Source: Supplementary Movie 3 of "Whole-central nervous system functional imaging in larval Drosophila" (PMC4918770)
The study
The authors build a fast multi-view light-sheet microscope and analysis software to record neural activity throughout the central nervous system (brain and ventral nerve cord) of third-instar Drosophila larvae. The CNS is dissected out, embedded in agarose and kept in saline, so it has no sensory input and no muscles.

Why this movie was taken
It is the two-photon (940 nm) version of the recording, slower than the one-photon mode but with better signal-to-background. All neurons express the calcium sensor GCaMP6s (57C10-GAL4, UAS-GCaMP6s). Grey is baseline GCaMP6s fluorescence, contrast-reduced to show anatomy. Colour is the calcium change, ΔF/F, from 0.5 (dark red) through yellow to 4.5 (white). Panels are maximum-intensity projections: dorsal (left), frontal (top right), lateral (bottom right), so depth is collapsed in each. No CNS regions are labelled. Volumes were taken at 2 Hz for one hour; the movie shows selected excerpts, so the printed clock (seconds from imaging onset) may jump. Scale bar 50 µm.

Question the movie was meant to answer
Where in the isolated CNS does calcium activity occur, and how is it organised in space and time?

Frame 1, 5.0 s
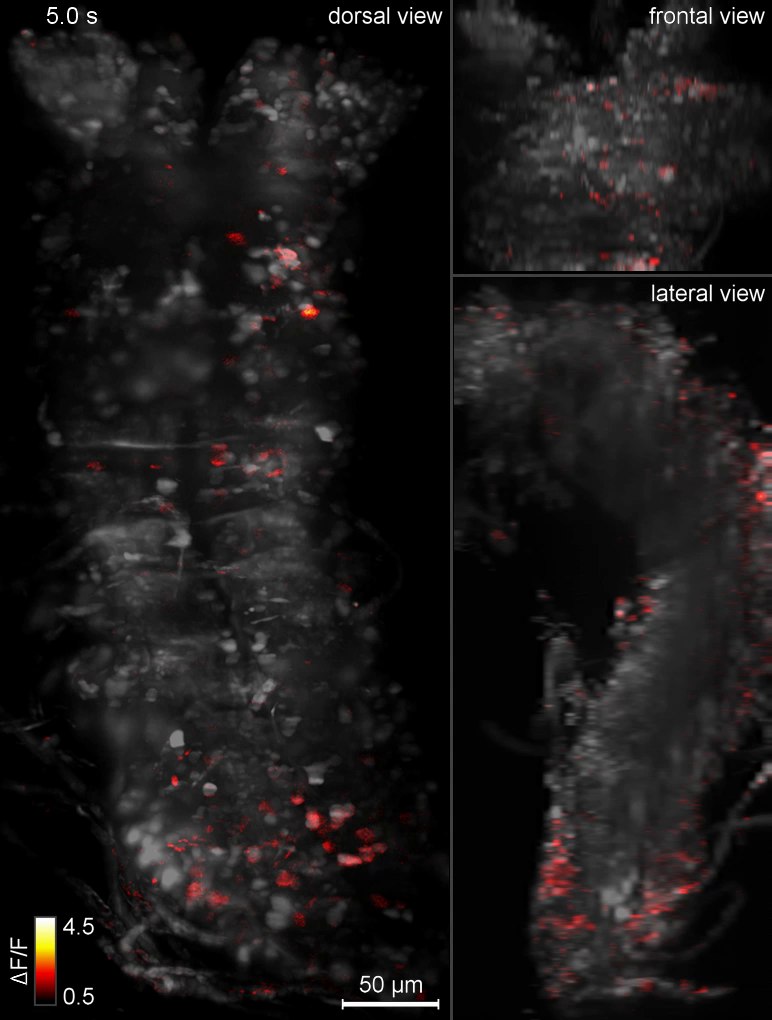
This is the isolated central nervous system of a Drosophila larva: paired brain lobes lie at the forked end, joined to the ventral nerve cord, whose abdominal end trails cut peripheral nerves. As in other insects, cell bodies form an outer rind around a core of neuropil, where axons and dendrites make synapses; fibres crossing the midline link the two sides. In intact larvae, segmental motor circuits fire in sequence along the cord to drive crawling. With muscles and sensory input removed, any sequence seen here must be generated within the CNS itself. GCaMP6s reports the calcium that enters neurons as they fire, but it decays over about a second or more, so it follows bursts rather than single spikes.

At 5 s the system is in a low, scattered state. Individual cell bodies are raised modestly above baseline, most densely near the posterior tip of the cord, with a smaller group toward the brain that includes one much stronger cell. The lateral view places most of this signal in the rind, while the neuropil is nearly silent. No mirrored pair of segments or travelling band is active, so the motor circuits are probably between bouts. Some of the faintest specks, near the 0.5 threshold, may be noise.

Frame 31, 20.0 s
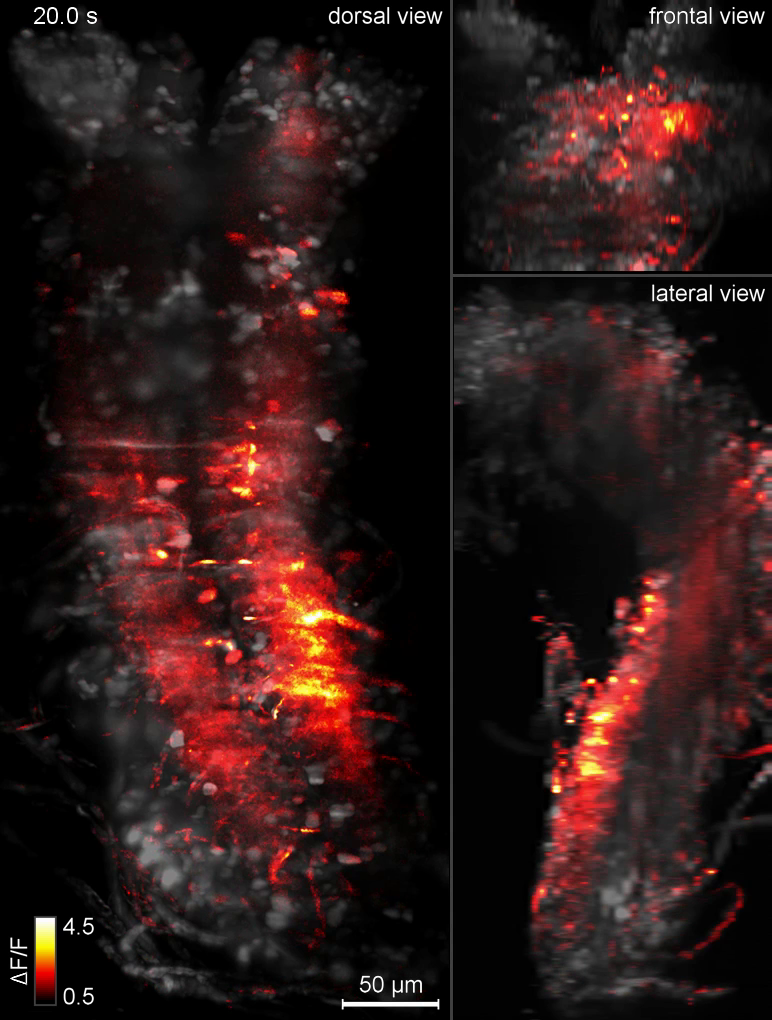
The motor circuits have probably left their quiet state and launched a front-to-back bout. Activity first strengthens in the anterior cord, where a few cells were already raised at 5 s. It then recruits more posterior neuropil on one side before the other. By about 15 s the second side is following, and by 20 s it is the stronger, peaking in mid-abdominal segments while the anterior cord fades but does not fall silent. Meanwhile, the posterior-tip cell bodies have largely returned to baseline.

The strongest signal lies along the dorsal neuropil, where motor neuron dendrites are known to lie, and processes leaving the cord toward the nerve roots light up, probably motor axons. In intact larvae, anterior-to-posterior waves drive backward crawling, and asymmetric activity accompanies turning. This bout resembles a slow, lopsided backward wave. Bright fibres crossing the midline could coordinate the two sides. One brain lobe is also weakly active, but its role is unclear.

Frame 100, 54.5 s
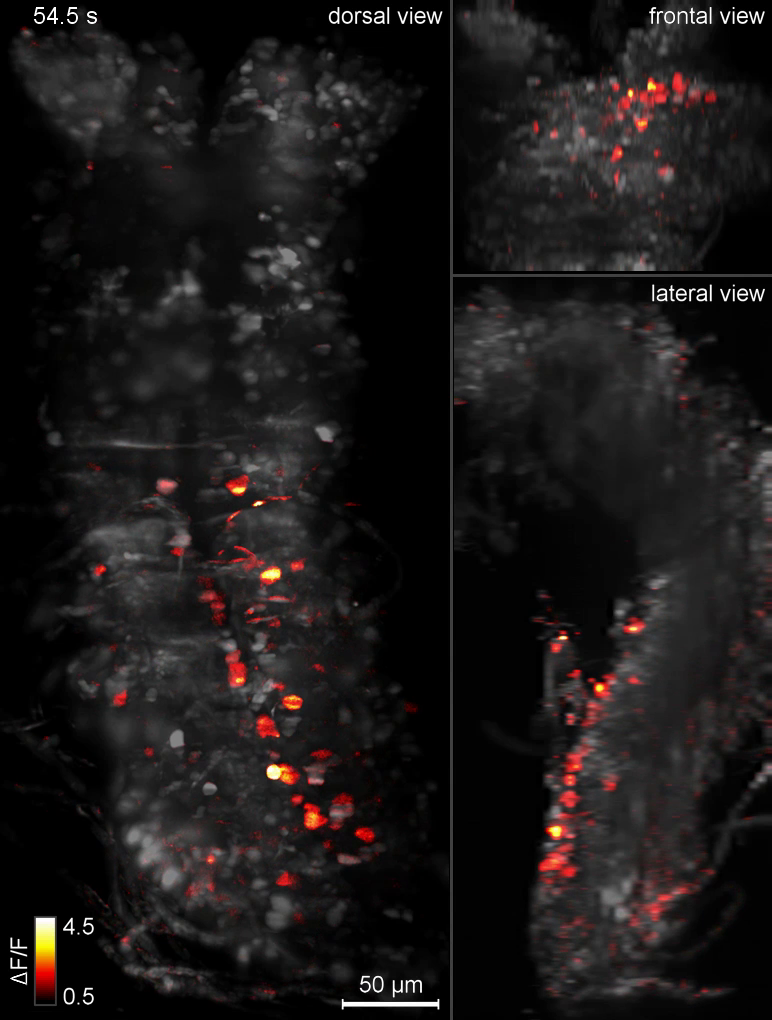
The bout turns out to be a train of front-to-back waves. The posterior cord and trailing nerves peak about four times, near 21.5, 27.5, 35 and 43 s, and anterior neuropil brightens again between peaks, so front and back alternate. Waves follow each other every 6–8 s, close to the average 5.8 s cycle reported for backward waves in isolated cords, where waves are also several-fold slower than in crawling larvae (PMC4637366), probably because sensory feedback normally speeds the handover between segments. Mid-cord neuropil stays much stronger on one side throughout. At each posterior peak, longitudinal neurites in the anterior cord light up on both sides while the neuropil around them is dim; they may belong to cells ascending from posterior segments. Anterior neuropil rises again at 47 s, but no wave follows.

The neuropil then shuts down almost everywhere by 54.5 s. Yet dorsal cell bodies near the midline, recruited progressively further back as the waves pass, stay high. They are probably motor neurons such as aCC and RP2. Large somata clear calcium more slowly than thin neurites, so this may be a lingering trace of the bout, though continued firing is possible. The brain lobe's weak activity weakens from wave to wave and has ended by about 36 s, so the last wave does not visibly need it.

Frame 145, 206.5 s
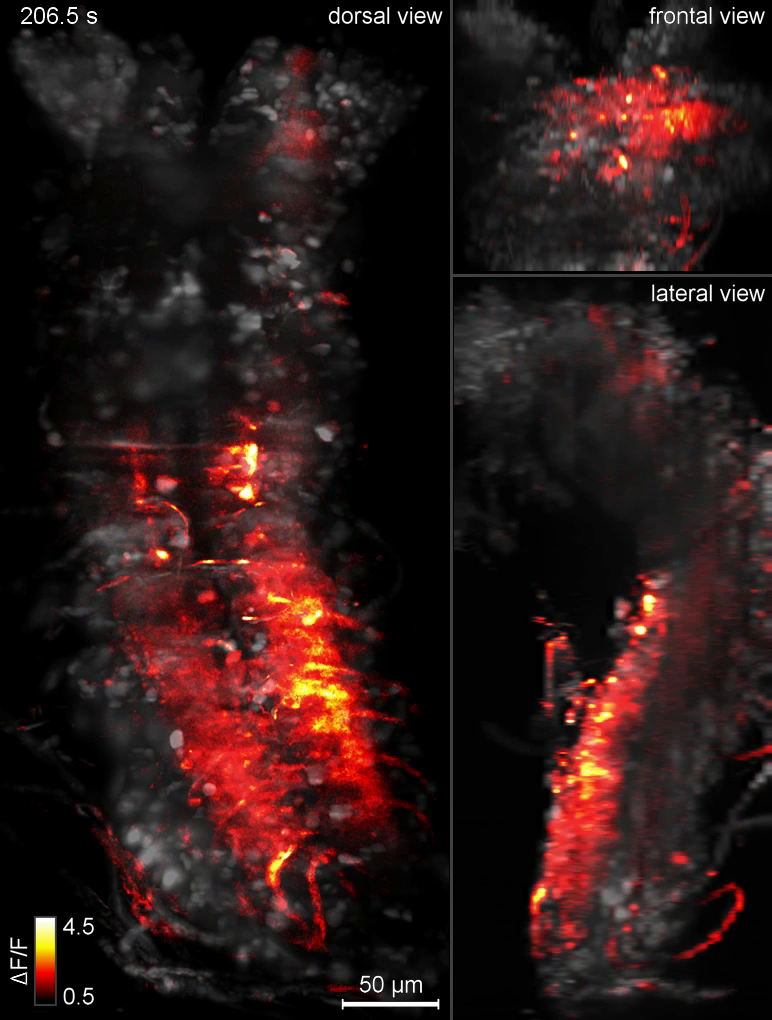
The cord has recovered and launches a second front-to-back bout. Between 54.5 and 62 s the dorsal somata fade steadily in place, supporting slow calcium clearance rather than continued firing. The record then skips from 65 to 196 s, when the neuropil is quiet but a few midline-crossing fibres are already bright; they may help start or coordinate the bout, though this is not proof.

By 199 s anterior cord neuropil is active on both sides, reaching further back on one. By 206.5 s activity fills the middle and posterior cord, strongest on the opposite side, while most diffuse anterior signal has faded. It nears the tip about 10 s after the quiet state. The first wave of the earlier bout took about as long, so the opening wave seems to build at a similar pace each time. Many dorsal somata remain near baseline within active neuropil, so dendrites again lead cell bodies. Nerve roots and trailing nerves light up, probably carrying motor output. One brain lobe rises with the bout and is already falling as the posterior cord fires, through either descending drive or ascending feedback.

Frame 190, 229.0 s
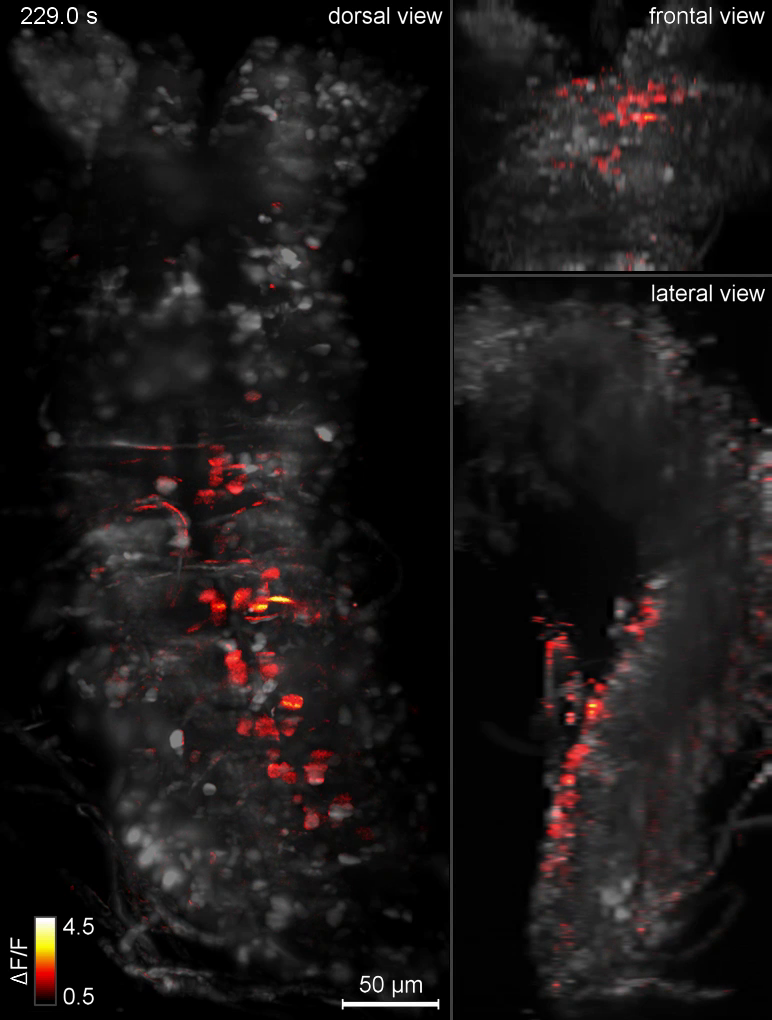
The second bout contains more than one wave: the cord launches another front-to-back wave before the first has cleared. The first wave peaks at the tip at 208 s. By 211 s the posterior cord has weakened while anterior neuropil, and the middle segments on one side, brighten again. Activity then strengthens in the middle segments at 214 s and reaches the tip and trailing nerves by 217 s, as the front fades. This crossing takes about 6 s, and the second side is again stronger in the mid-cord. The two tip peaks lie about 9 s apart, so segmental circuits can be re-excited within seconds. At 220 s the anterior neuropil rises again, but no wave follows, much as in the first bout; excitation there probably fell short of recruiting the next segments.

By 226 s the neuropil is nearly silent. The paired dorsal somata, recruited front to back, again outlast it and dim in place by 229 s, as expected from slow calcium clearance. The brain lobe faded before the second wave reached the tip, so strong posterior activity alone does not drive it, and sustained lobe activity is probably not needed to finish a wave.

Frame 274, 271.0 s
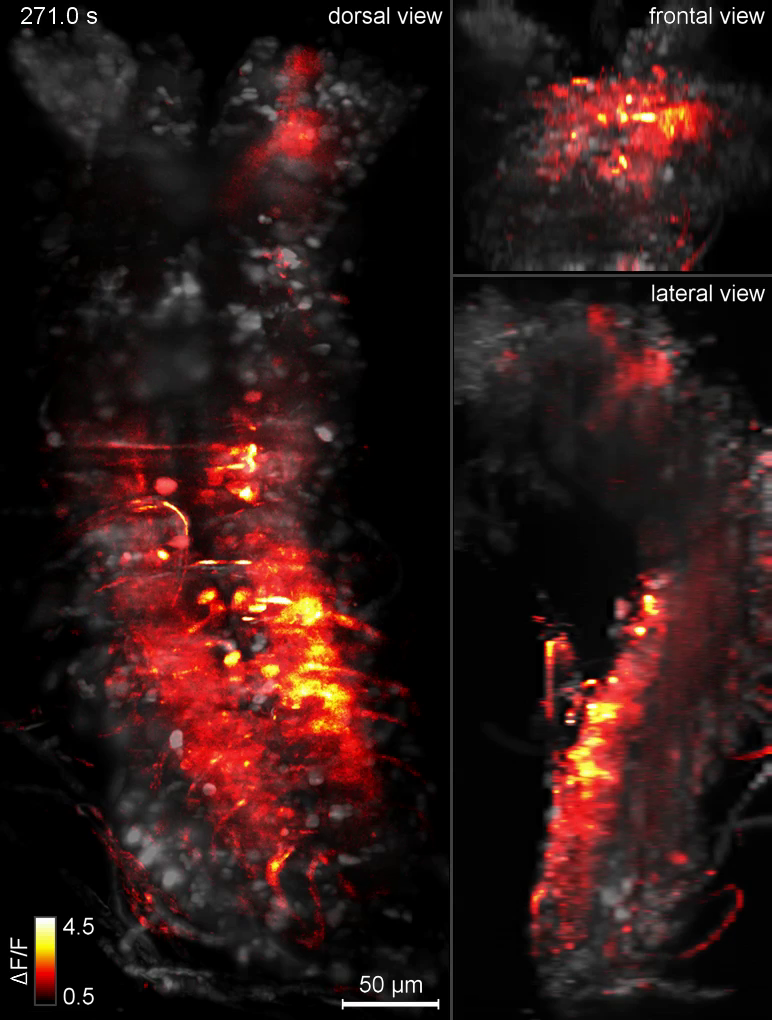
After about 30 s of near-silence, the cord generates a third front-to-back bout, so the isolated CNS can restart this rhythm repeatedly. First the paired dorsal somata decay in place, nearly gone by 242.5 s, again as slow calcium clearance predicts. At 257.5 s the neuropil is still silent, but a few midline-crossing fibres rise slightly. This fits an early role in starting the bout, though they could simply be the most sensitive reporters of weak input.

By 263.5 s anterior neuropil is active on both sides, with one side reaching further back. By 271 s the wave fills the middle and posterior cord, now strongest on the opposite side. Anterior neuropil dims while anterior dorsal somata brighten, so cell bodies lag again. Lateral and posterior nerve processes light up, probably as motor output. The repeated lopsidedness suggests a stable bias between the two sides in this preparation.

The same brain lobe is active by 263.5 s, before strong posterior activity, so feedback from the posterior cord is unlikely to trigger it; anterior feedback or descending drive remains possible.

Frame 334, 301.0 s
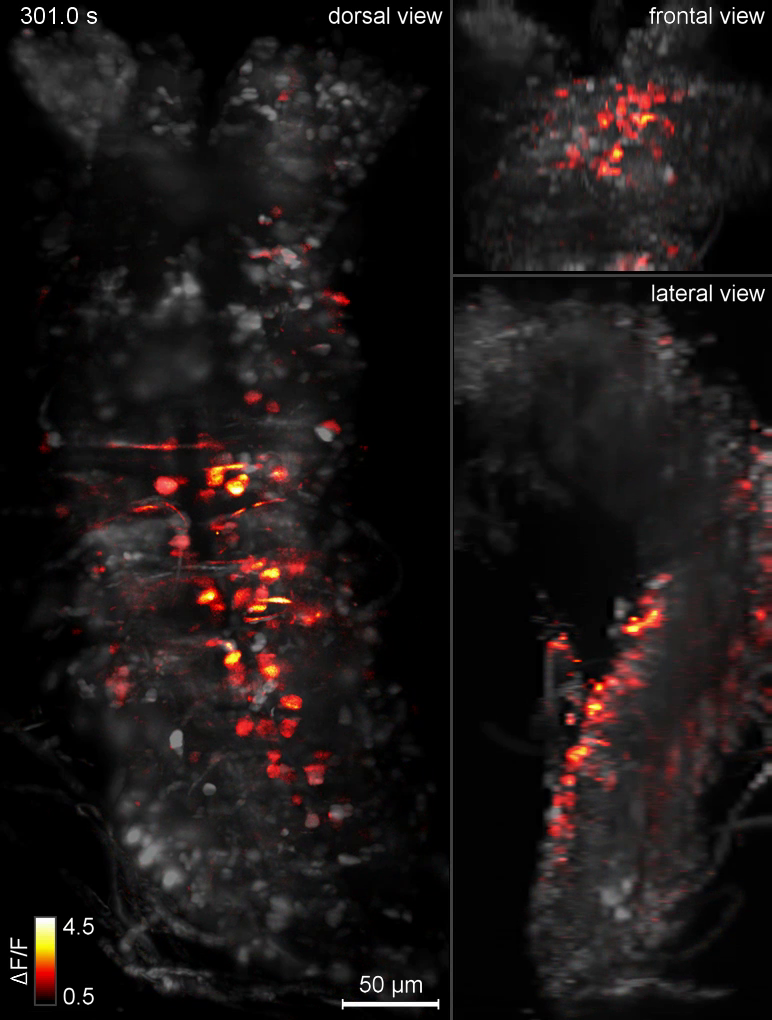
The third bout turns out to hold more than one wave before the cord falls quiet. By 275.5 s anterior neuropil is re-excited on both sides while posterior activity weakens. After a broad dip at 281.5 s, activity surges through the middle and posterior cord by 286 s, with tip and trailing nerves lit and the front faded. The same side dominates. Anterior and mid-cord neuropil rises again at 290.5 s, but fades by 296.5 s without a visible posterior peak, so this excitation probably stalled, as in earlier bouts.

Dorsal somata farther back, near baseline at 271 s, brighten by 286 s and outlast the neuropil at 301 s. Waves only seconds apart probably arrive before these cells clear their calcium, so it sums across waves. Weaker somata persist in the ventral rind too.

The brain lobe tracks the anterior cord with a short delay. It brightens again at 277 s, about 1.5 s after the anterior rise, nearly disappears as the posterior cord surges, and recovers to about half its earlier strength by 293.5 s, some 3 s after the anterior cord rises at 290.5 s. This fits feedback from the anterior cord, or input shared by both, better than lobe drive starting each wave.

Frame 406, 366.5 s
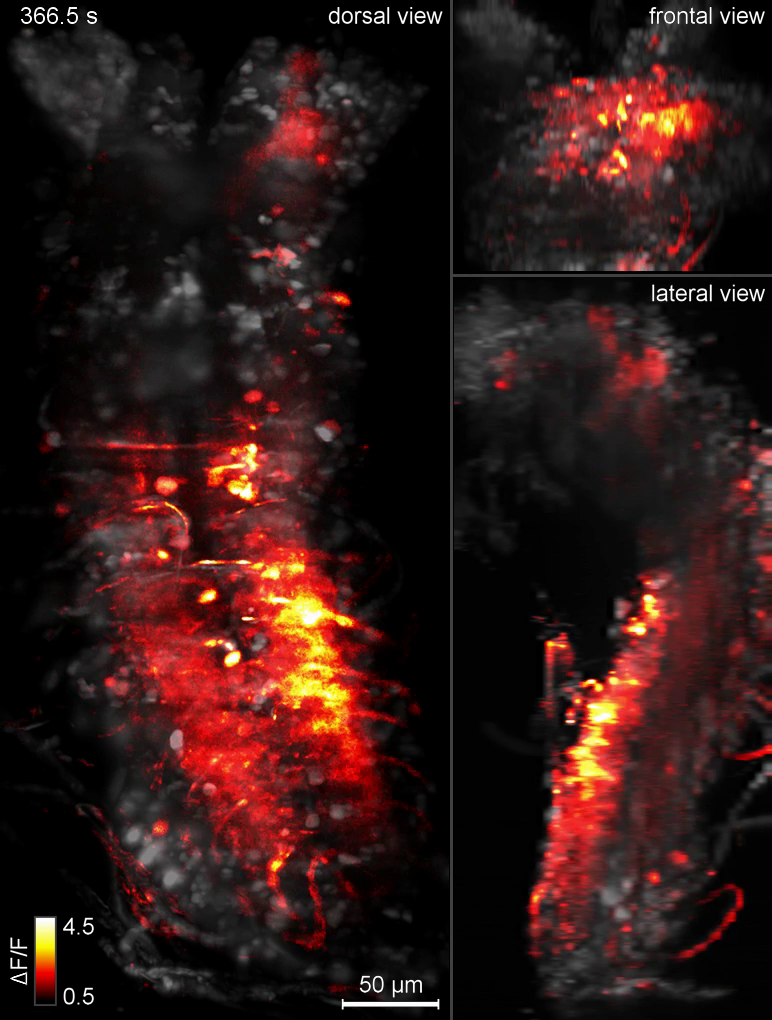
The cord rests again, then generates a fourth front-to-back bout. From 301 to 319 s most dorsal somata dim in place, as slow clearance predicts. However, one modestly raised anterior soma barely fades while initially brighter cells drop to near baseline, so it may clear calcium unusually slowly or keep firing between bouts.

The record skips from 319 to 350 s, when the neuropil is silent. Anterior neuropil first brightens at about 351.5 s, and by 353 s it is active on both sides, reaching further back on one. By 360.5 s the anterior and middle cord are strongly recruited. By 366.5 s the wave fills the middle and posterior segments, the opposite side has become dominant, and diffuse anterior signal has faded. Lateral and trailing nerves light up, probably with motor output.

The brain lobe is only faint at 354.5 s but strong by 360.5 s, after anterior cord activity is established. This weakens the idea that it triggers the bout, and makes ascending feedback more plausible. It lies on the cord's dominant side, so the two may share a lateral bias.

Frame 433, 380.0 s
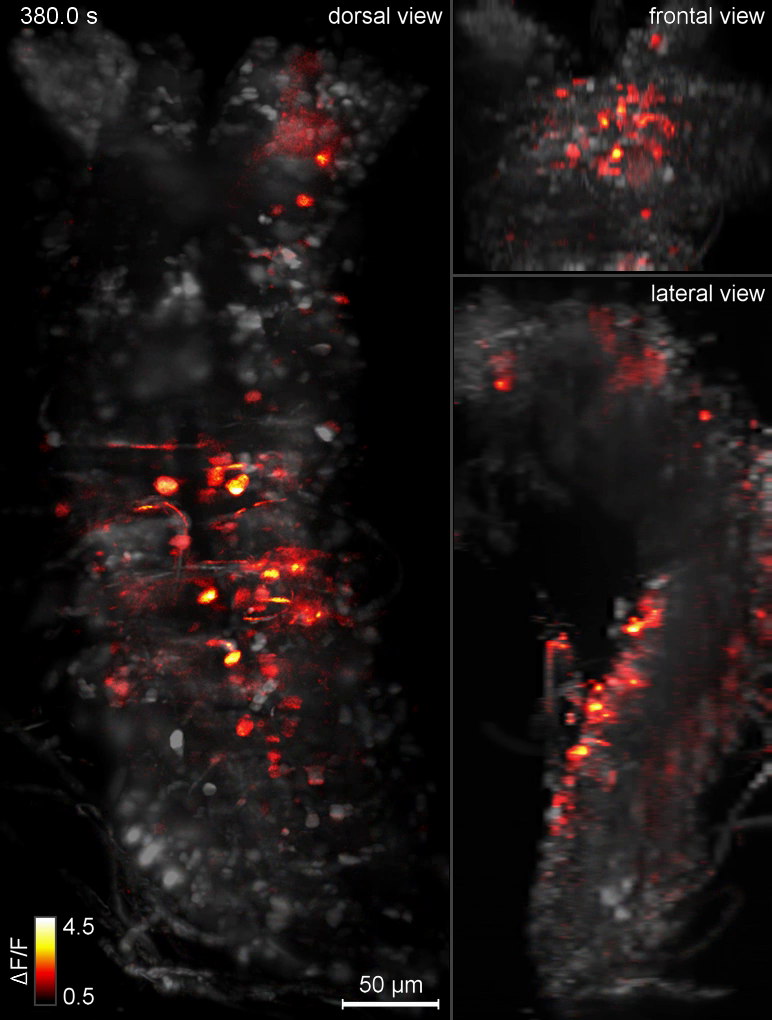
The fourth bout ends after one full wave and a stalled re-excitation. The wave reaches the tip at 368 s. By 369.5 s the strongest mid-cord neuropil activity on the dominant side has shrunk to one segment-sized patch, while weaker activity extends to the posterior tip. Anterior neuropil brightens again on both sides until about 372.5 s, but no second posterior peak follows, so this drive probably failed to recruit the next segments. The posterior cord then dims first, and most neuropil is near baseline by 380 s.

Dorsal somata again outlast it, including a row farther back on the dominant side. Several midline-crossing fibres and a soma's neurite also stay bright, so slow clearance by large cell bodies is not a full explanation; these neurons may still be firing.

The brain lobe dips as the wave fires the tip, then brightens again to nearly its earlier peak by 375.5 s, a few seconds after the anterior cord's re-excitation. It then outlasts most cord neuropil, and two cells in and behind it brighten. The lobe therefore seems to follow the anterior cord here, although slow calcium decay could stretch the delay.

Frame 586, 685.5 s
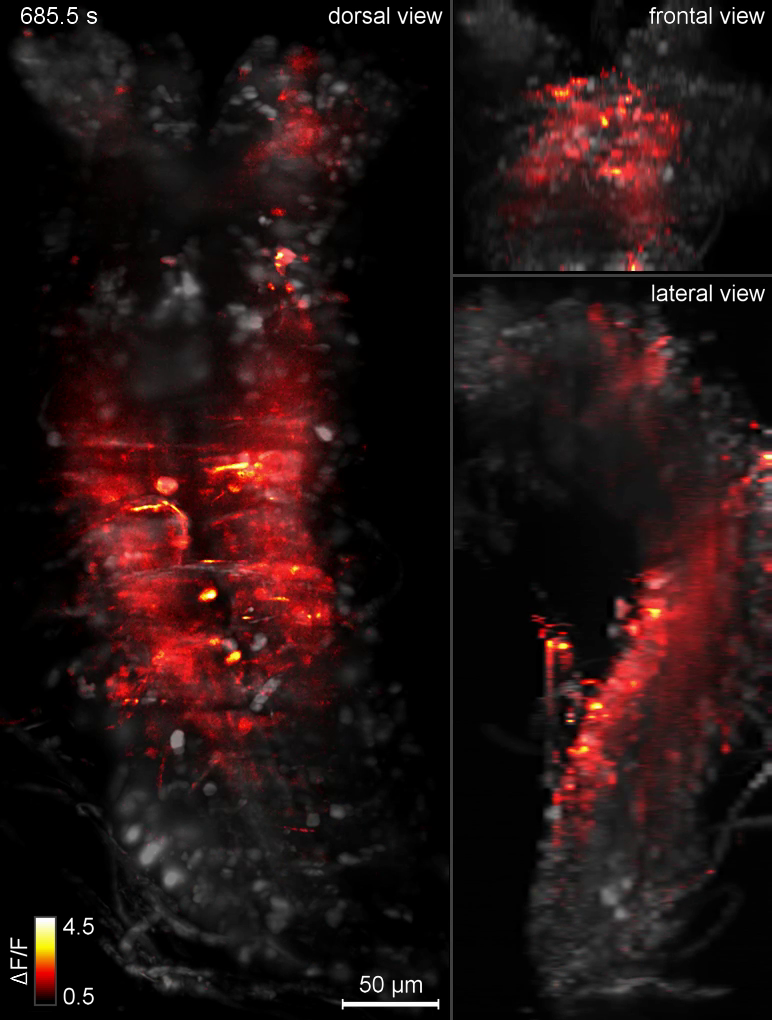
The cord completes a fifth bout and begins another, and this time both brain lobes take part. By 393.5 s the bright neurites and midline fibres have gone dark while somata dim in place. After a skip to 420.5 s, both lobes and the tract joining them glow faintly by 425 s, with a mid-cord patch and faint anterior neuropil. Anterior and middle neuropil is active on both sides by 426.5 s. The posterior tip follows abruptly at 431 s with trailing nerves lit, while segments just ahead of it stay weak. It fades, then fires again at 438.5 s as the anterior cord declines. The bout starts in front, but these posterior bursts look separately triggered rather than carried by a smooth wave. The lobes' early rise keeps descending drive possible, and they outlast most cord neuropil at 450.5 s.

The record skips from 459.5 to 670.5 s, when the cord is nearly silent. By 685.5 s anterior and middle neuropil is active on both sides while the tip is quiet, probably another front-to-back wave. The sides are even here, and in the fifth bout the usually weaker side was stronger in mid-cord, so the lateral bias is not fixed. One cell's curved neurite is bright while its soma barely rises; at 450.5 s the reverse held, as slow somatic clearance predicts.

